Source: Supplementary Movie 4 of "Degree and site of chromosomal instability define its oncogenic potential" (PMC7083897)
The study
The authors made mice with Cre-inducible mutations (T649A, "TA", or D637A, "KD") in the spindle assembly checkpoint kinase Mps1. Combining these alleles with wild-type Mps1 is meant to give different degrees of chromosomal instability, whose effects on the intestine they study.

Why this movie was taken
It is part of live scoring of chromosome segregation in organoids grown from colon adenomas. This organoid is CiMKi TA/TA; Apc Min/+; Villin-Cre: both Mps1 alleles switch to T649A in the gut from embryonic day 12.5, in a tumour-prone Apc-mutant background. Supplementary Movie 3 is the wild-type-Mps1 counterpart. H2B-mNeon marks chromatin. Spinning-disk confocal stacks were taken every 3 min; the printed clock runs from 00h 00m to 04h 57m. Left: colour shows depth, 0 to 60 µm (purple is the bottom of the organoid, red the top), used to locate cells. Right: maximum projection of the same organoid; its colours are not a depth code. Scale bar 40 µm.

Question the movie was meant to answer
When cells in this organoid divide, how are the chromosomes distributed to the daughter cells, and how often, if at all, are there errors?

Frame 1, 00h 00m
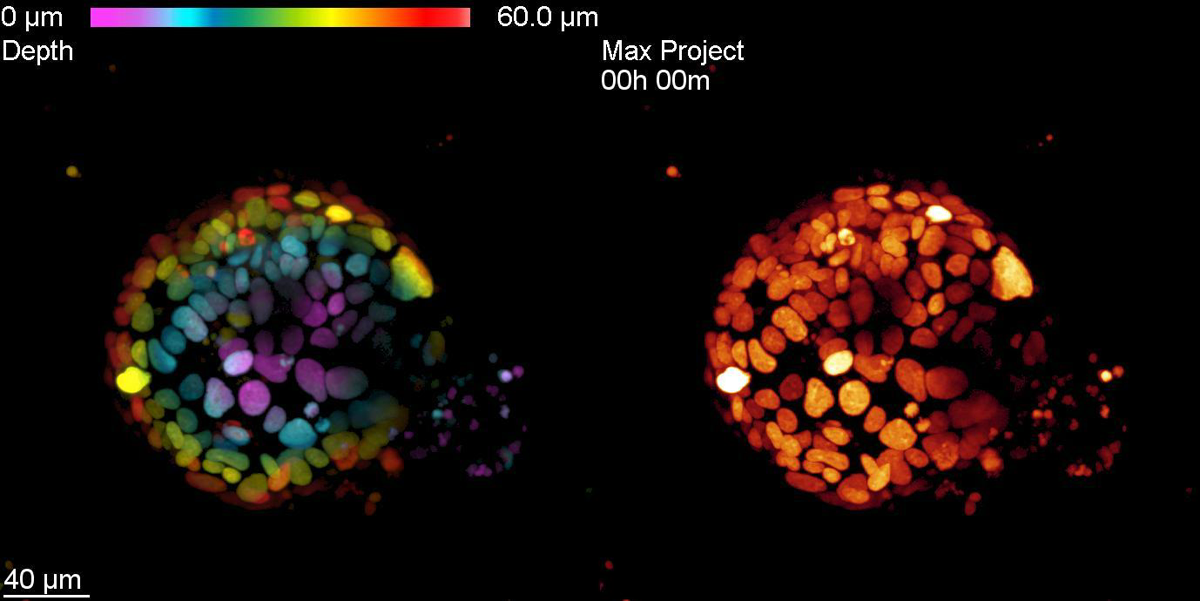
This organoid is a hollow ball of adenoma epithelium, and H2B-mNeon labels the chromatin in each cell. The deepest nuclei lie centrally and shallower ones ring the edge, as expected for the lower part of a curved wall around a lumen. Loss of Apc function in such tumours keeps Wnt signalling high and cells cycling. Normally, Mps1 at unattached kinetochores starts the checkpoint that restrains APC/C and also helps correct faulty attachments, so sister chromatids separate only once all chromosomes are bi-oriented. T649A probably weakens the kinase, by analogy with human Mps1 lacking activation-loop phosphorylation at T676, where cells still align most chromosomes but often enter anaphase with misaligned or lagging ones [PMC2408436]. The movie can test for that.

Cells are already dividing. Beside a large round nucleus in the lower wall, two compact, knobbly chromatin masses about 10 µm apart are probably sisters in late anaphase or telophase; one carries a short spike, perhaps a trailing chromosome arm. Near the lower rim, a nucleus has lost its smooth outline and become a clump of threads, so it is probably in prometaphase. Most other cells are in interphase, with smooth, oval nuclei. Nuclear size varies widely: one irregular rim nucleus is about 25 by 17 µm. Earlier missegregation or failed cytokinesis could have raised DNA content, but size alone does not prove aneuploidy. Chromatin fragments beside the organoid are probably remains of dead cells.

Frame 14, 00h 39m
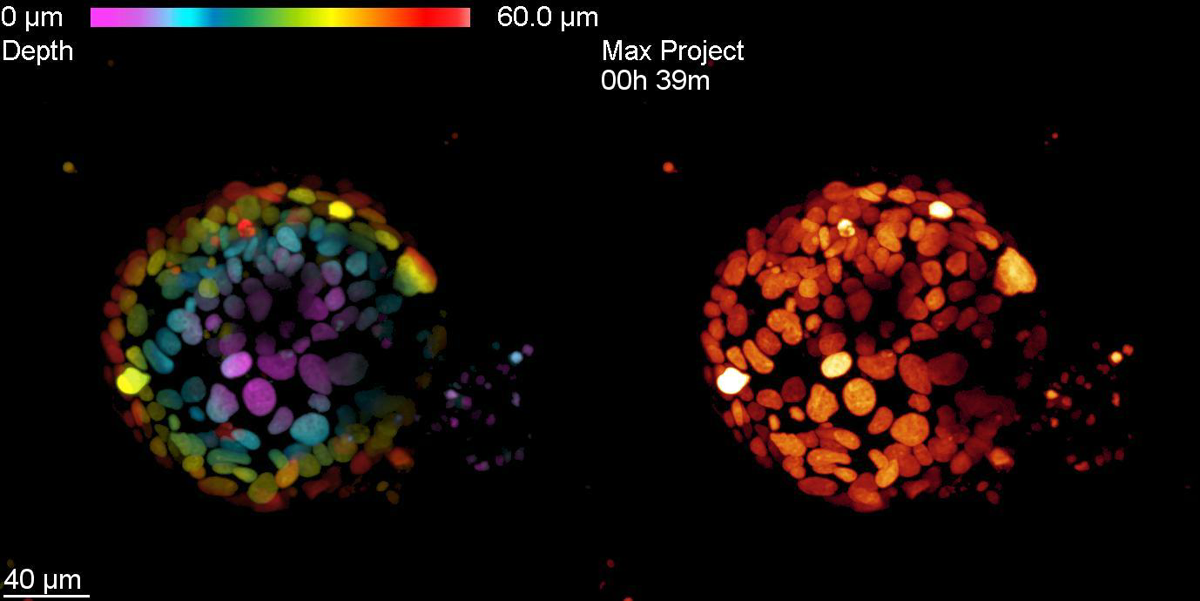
At least four cells have now divided. The lower-rim cell that was clumped at the start is two masses by 00h 06m, one shallower than the other, and a cell on the opposite rim swings a compact chromatin bar away from its partner's position by about 18 to 21 min. Two divisions can be followed from entry. In the flank, chromatin turns grainy by about 18 min, is free of the nuclear outline at 21 min, forms a knobbly cluster and ring at 24 to 33 min, and is two compact masses about 11 µm apart by 36 min. A second cell, closer to the centre, follows almost the same course. Anaphase thus comes about 15 min after the nucleus breaks up. A ring just before anaphase could mean that a weak checkpoint did not wait for full alignment, but a metaphase plate seen face-on also looks like a ring, so shape and speed alone are no proof. Neither pair shows a clear bridge or laggard. The central one is partly covered by a rounded nucleus at a different depth, which shifts between frames and probably belongs to a loose cell in the lumen, and H2B cannot count chromosomes.

The telophase pair beside the large round nucleus has decondensed into two nuclei. The brightest bodies barely change, so they are probably interphase nuclei rich in H2B-mNeon, or pyknotic, rather than ordinary mitoses. The giant rim nucleus stays intact.

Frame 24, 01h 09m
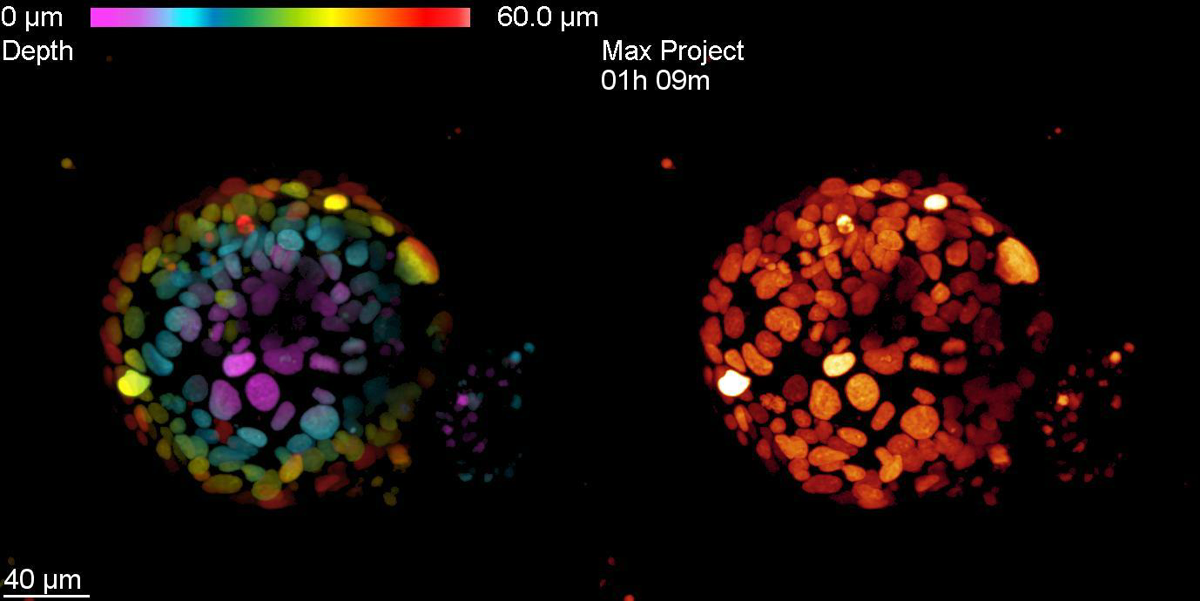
A second wave of mitoses passes through the epithelium, and several cells align their chromosomes clearly before splitting. Beside the very bright central nucleus, a cell condenses its chromatin by 45 min, gathers it into a rough plate by 54 to 57 min and separates two masses by 60 min, which become compact bars by 63 min and dent the neighbouring nucleus. Nearby, two neighbours with large nuclei enter mitosis almost together. Both are plate-like by about 63 min, but the fainter one has two bars at 69 min while the brighter one still holds a single plate. In the upper-left wall, a large granular nucleus breaks up at 57 min into a bent string of chromatin, rounds into a cluster by 66 min and is two masses at 69 min. Nuclear breakup to anaphase takes about 12 min in these cells. That is quick and fits a weakened checkpoint, yet the plates show that attachment and congression are not abolished, as expected if some Mps1 activity remains.

The plates are ragged, but the separated pairs show no persistent bridge. A small body beside the upper-left cell was there before division and lies at another depth, so it is not chromatin that this cell left behind. One flank cell has just lost its nuclear outline, and an upper-wall nucleus is turning thread-like. The giant rim nucleus remains smooth, in interphase.

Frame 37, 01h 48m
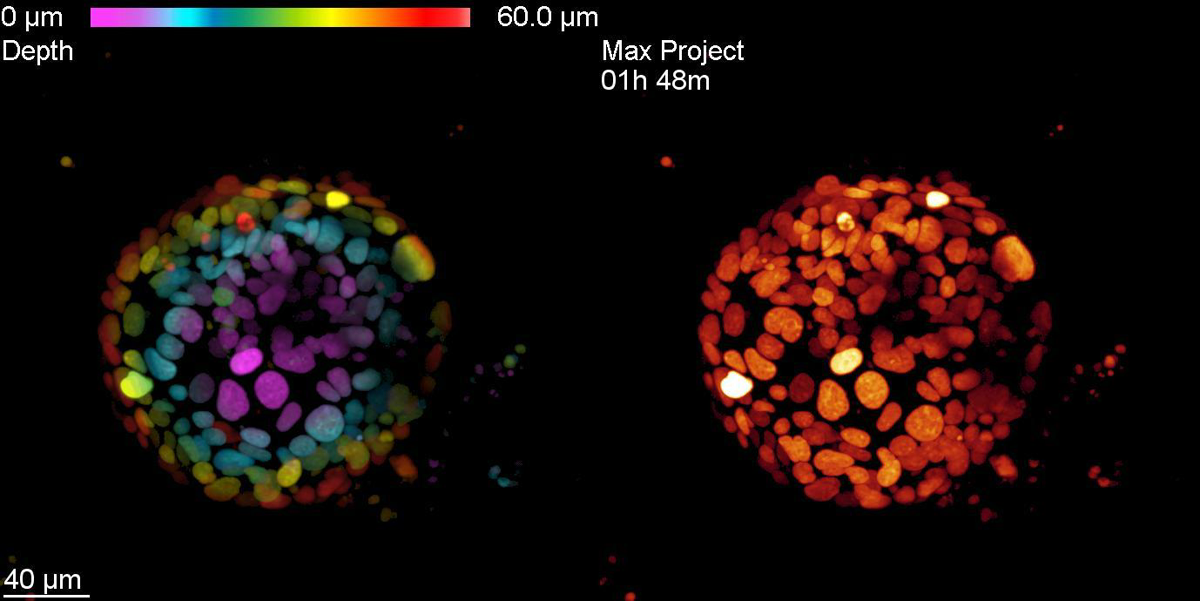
A flank cell now missegregates, or comes close to it. Its chromatin is free of the nuclear outline by 01h 06m and stays a broad, lumpy cluster without a tight plate to 01h 15m. At 01h 18m two masses are parting with chromatin strung between them, and at 01h 21m a separate small piece lies in the gap while the masses are about 11 µm apart in projection. By 01h 24m the piece is gone, and the lower daughter has gained a bud facing its sister, which persists. This is what a lagging chromosome looks like when a merotelic attachment goes uncorrected and one daughter finally takes it in; whether it reached the correct daughter is unknown.

Other divisions look cleaner. The brighter of the two neighbours splits its plate into two masses at 01h 12m. A large upper-wall nucleus condenses into threads by 01h 15m, forms a ragged band at 01h 18m to 01h 24m, trails chromatin arms as it parts at 01h 27m, and is two compact masses about 13 µm apart by 01h 30m, with no lasting bridge. A faint deep cell beneath it also divides, between 01h 24m and 01h 27m.

Near the giant rim nucleus, which is still intact, a dim nucleus becomes a prometaphase-like ring at 01h 42m and a short plate by 01h 48m. Clean-looking separation does not exclude whole-chromosome missegregation, which H2B cannot count.

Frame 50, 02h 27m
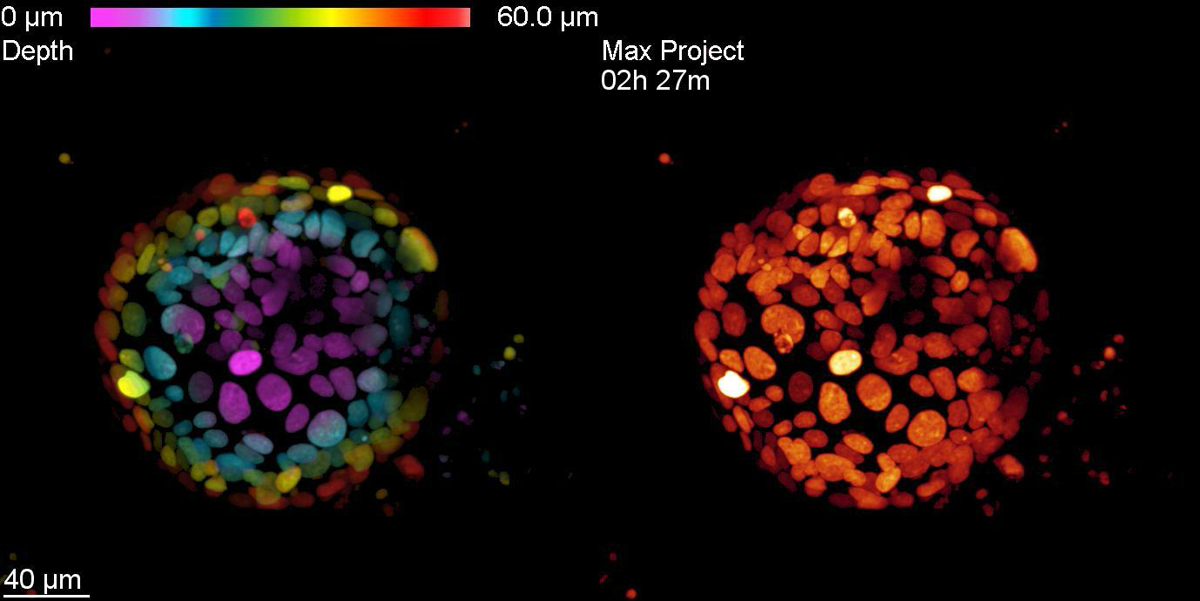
A cell in the lower wall appears to die rather than divide. Beside a large, folded nucleus, a smooth nucleus turns mottled by 02h 00m, gathers its chromatin into clumps and then crescents at its edge by 02h 12m, and shrinks to a few ragged fragments by 02h 27m. Its outline stays round while the chromatin clumps, and no plate or daughter pair follows, so this is probably apoptosis. The depth signal moves from the wall level toward the lumen, so the neighbours may be extruding it. Missegregation or DNA damage could have triggered this, but I did not see the cell's previous division, and tumour epithelium also loses cells for other reasons.

Mitosis continues meanwhile. The dim cell near the giant rim nucleus splits by about 01h 57m, its products at different depths. Its neighbour then turns speckled at 02h 00m, lines up a ragged plate at 02h 06m to 02h 09m, and is two compact masses about 12 µm apart by 02h 15m. A small body near them sits at another depth and was there beforehand, so it is not a laggard. At the lower rim, a large nucleus breaks up at 02h 00m, forms an open horseshoe at 02h 06m and stays clumped to 02h 18m; by 02h 27m two daughters lie stacked at different depths, after a longer prometaphase than its neighbours'. Neither pair shows a visible error.

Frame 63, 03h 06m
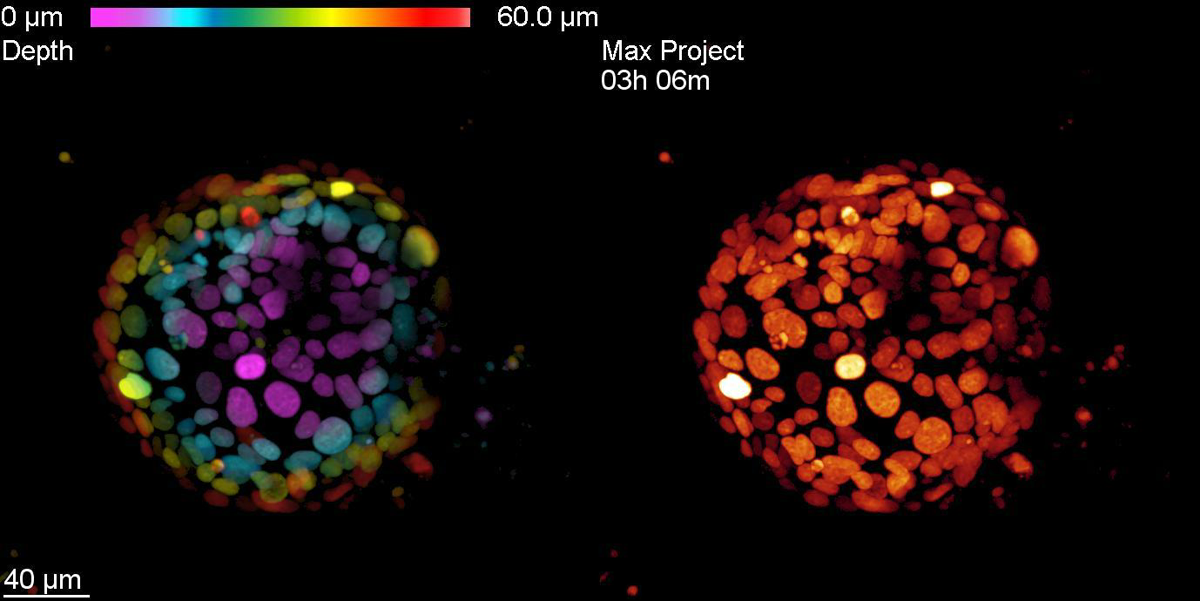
A cell in the upper-left wall aligns its chromosomes and divides without a visible error. Its nucleus is mottled by 02h 42m and a bent, clumpy band at 02h 48m. The spindle holds the chromatin in a frayed plate, about 14 µm long with projecting arms, at 02h 51m to 02h 57m. At 03h 00m two masses have just parted, and by 03h 03m they are compact and about 14 µm apart. The faint specks near the upper mass lie at another depth and were beside the plate earlier, so they are not laggards. The upper mass looks small partly because it lies against neighbouring nuclei. Several minutes on a plate would suit residual Mps1 activity.

In the lower wall, another cell loses its nuclear outline at 02h 36m, shows a clumpy, spiky figure to 02h 48m and is two masses at 02h 51m, one half hidden behind a bright nucleus.

Next to the lower-rim daughters, a small nucleus condenses into a very bright, compact body between 02h 30m and 02h 45m and stays so. It is probably a second dying cell; a nucleus at that depth was already there before the division, so it need not be a daughter.

The apoptotic fragments still sit beside the folded nucleus, so extrusion into the lumen is unproven; a neighbour may have engulfed them. A rounded bright nucleus below the dividing cell jumps about at luminal depth and is probably a loose cell. The giant rim nucleus remains in interphase.

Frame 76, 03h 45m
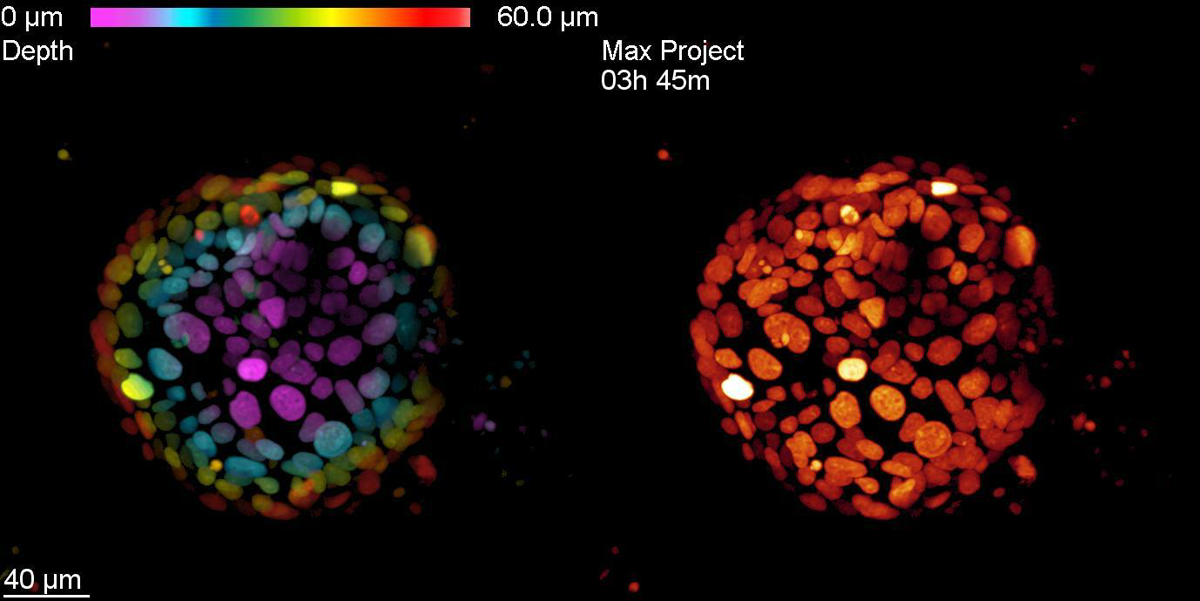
The dim cell beside the very bright central nucleus completes an unusually readable mitosis, because it lies in the deepest wall with little overlap. Its nucleus turns mottled by 03h 18m and becomes a clumpy cluster at 03h 24m. The spindle gathers the chromosomes into a frayed band at 03h 30m and a narrow plate about 14 µm long by 03h 33m, which turns face-on at 03h 36m. At 03h 39m two similar masses lie about 13 µm apart. This cell therefore did congress its chromosomes before anaphase, about 15 min after the nucleus broke up, which residual Mps1 activity would allow. A small body between the two masses from 03h 39m resembles a laggard, but its depth signal places it some 35 µm or more above both daughters. It is therefore probably a fragment of a dead cell projected over them, and I would score this division as free of visible error.

At the lower rim, a cell loses its nuclear outline at about 03h 09m, shows an open rosette with radiating chromosome arms to 03h 27m, and is two masses by 03h 30m. Its prometaphase lasts about 20 min, so some checkpoint delay may operate here. Its daughters then slip behind neighbours and cannot be scored closely.

The apoptotic fragments stay nested against the folded nucleus, which favours engulfment over extrusion. The giant rim nucleus remains in interphase.

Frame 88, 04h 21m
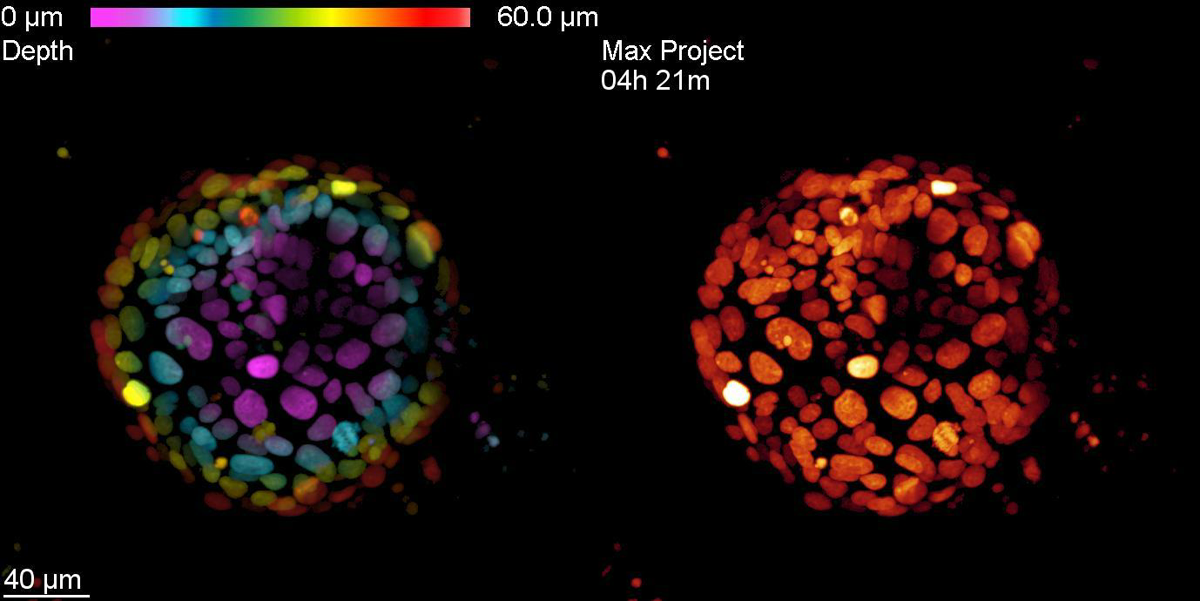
An enlarged cell in the lower wall enters anaphase before all its chromosomes are aligned, the clearest sign yet of a weak checkpoint. Its round nucleus, about 17 µm across, is granular by 03h 54m and breaks up at 04h 00m into a prometaphase cluster. From 04h 09m a bright plate forms while a rod of chromatin lies off on one side and several chromosomes or arms project from the other. At 04h 18m the plate is tight and edge-on, but the rod and a separate clump still sit off it on opposite sides, at the same depth. By 04h 21m the chromatin is a striated oval, probably two sister sets just parting, with a clump still outside. Intact Mps1 signalling from such stray chromosomes should have delayed this. The stray ones may each have gone whole to one pole, though H2B cannot show where they ended. Anaphase comes about 20 min after nuclear breakup, no faster than some other cells here. The large nucleus suggests extra chromosomes, which would make alignment harder.

At least three other cells divide: one touching this cell at a shallower depth, by about 04h 18m; one in the upper-left wall, by 04h 06m; and one in the deep wall, by 04h 18m to 04h 21m.

The central daughters are smooth and elongated. The small body near them keeps its shallower depth and shifts about independently, so it is debris rather than a micronucleus. The giant rim nucleus remains in interphase.

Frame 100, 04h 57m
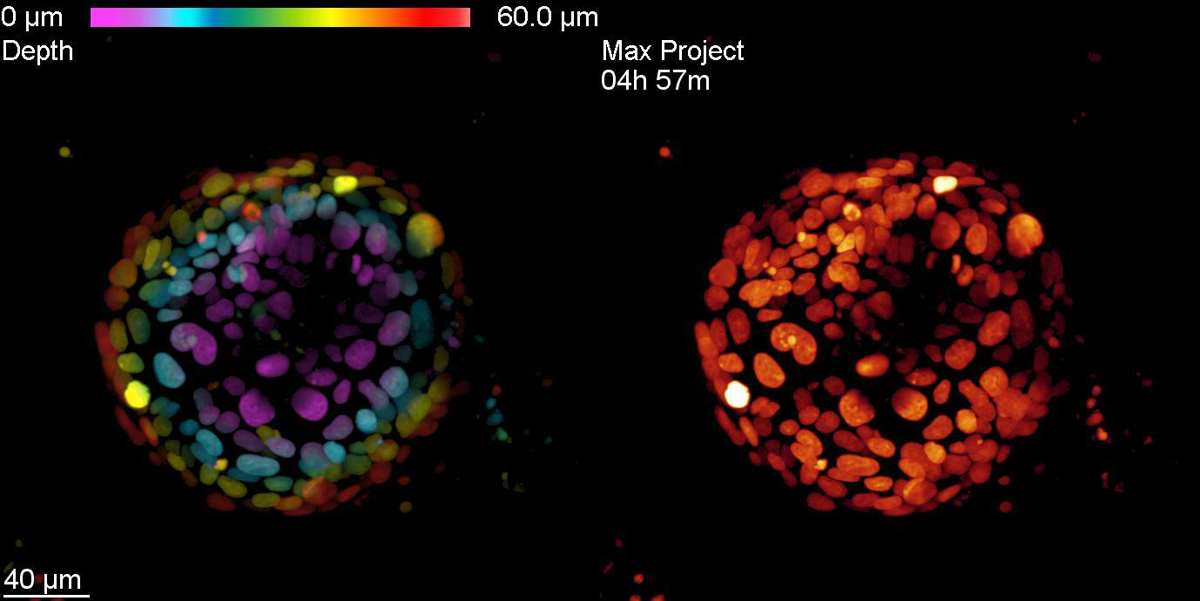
The enlarged lower-wall cell completes anaphase, so the striated oval at 04h 21m was early anaphase. At 04h 24m the spindle has already pulled the chromatin into two compact masses of similar projected size about 17 µm apart, and by 04h 27m they are about 20 µm apart. A finger of chromatin projects from the lower mass toward the midzone, shortens and is absorbed by about 04h 45m, and both daughters have decondensed by 04h 57m without a visible micronucleus. The stray chromosomes seen before anaphase have thus been taken into one daughter or the other. I would score this as anaphase with unaligned chromosomes; equal-looking masses do not show that the counts are equal.

In the upper wall, a dim nucleus turns clumpy by about 04h 36m, bends into an open figure at 04h 42m and becomes a narrow plate by 04h 48m to 04h 51m. At 04h 54m it has parted into two slender bars about 9 µm apart, and at 04h 57m they are about 12 µm apart with a clear gap, so this anaphase followed good alignment. One bar is fainter, possibly because it lies near the edge of the imaged volume.

The fragments in the folded nucleus's indentation look rounded and have returned to that nucleus's depth, which suits digestion after engulfment. The bright central nucleus dims, probably by leaving the imaged depth. The giant rim nucleus never divided, and its shrinking outline probably reflects the same drift.

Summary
This organoid is a hollow ball of Apc-mutant adenoma epithelium whose cells keep cycling. Loss of Apc is known to sustain Wnt-driven proliferation, and both Mps1 copies carry T649A, which probably weakens the delay that holds anaphase until all chromosomes are attached. At least twenty cells scattered through the wall divide in five hours, including a pair already in late anaphase or telophase at 00h 00m. Most gather a plate or frayed band first (for example 00h 54m, 01h 03m, 02h 54m, 03h 33m, 04h 51m), so chromosome capture and congression largely work. Anaphase follows nuclear breakup by about 12 to 21 min. One flank cell leaves chromatin between its daughters (01h 18m to 01h 21m), and one enlarged cell starts anaphase with chromosomes off the plate (04h 18m to 04h 21m). Another cell fragments, probably by apoptosis, between 02h 00m and 02h 27m, and a second small nucleus condenses and stays compact from about 02h 33m. Most nuclei stay in interphase, and they vary widely in size throughout.

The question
Partly answered. Most divisions I could follow deliver two compact chromatin masses without a persistent bridge. Two show a visible fault: the lagging piece in the flank cell, taken into one daughter by 01h 24m, and anaphase with unaligned chromosomes in the enlarged cell. Both kinds of fault are known from human cells with the weakened Mps1 mutant T676A, which align most chromosomes but enter anaphase with misaligned or lagging ones [PMC2408436]. Three small bodies that look like laggards or micronuclei in projection (beside the divisions at 02h 15m, 03h 03m and 03h 39m) lie at other depths and are not counted. Two in about twenty is a minimum, not a rate: overlap hides several daughters, 3-min sampling can miss brief laggards, and H2B does not count chromosomes. Speed is no proof either, since one cell I timed in the wild-type counterpart took about 21 min. One organoid cannot show that the Mps1 mutation is the cause; that needs scoring of the original stacks from several organoids of each genotype.

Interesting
The giant rim nucleus, about 25 by 17 µm at the start, never divides. It could be a polyploid cell that has left the cycle. Its persistence is clear; its ploidy is a guess. DNA content or centromere FISH, with EdU and p21 staining, would test this.

The enlarged lower-wall cell splits with stray chromosomes still off its plate, about 20 min after nuclear breakup. A large chromosome load might leave more chromosomes unaligned when a weak checkpoint runs out. With one cell, my confidence is low. Relating nuclear volume to unaligned chromosomes at anaphase across many cells, in mutant and wild type, would test it.

The dying cell's fragments first rise toward the lumen, then round up in a neighbouring nucleus's indentation and return to its depth by 04h 57m. This suggests that epithelial cells engulf dead neighbours rather than only shedding them, as reported for infected enterocytes in neonatal intestine and organoid cultures [PMC10837083]. I am moderately sure of the association and less sure of engulfment. A membrane marker with cleaved caspase-3 and LAMP1 staining would distinguish it from simple contact.

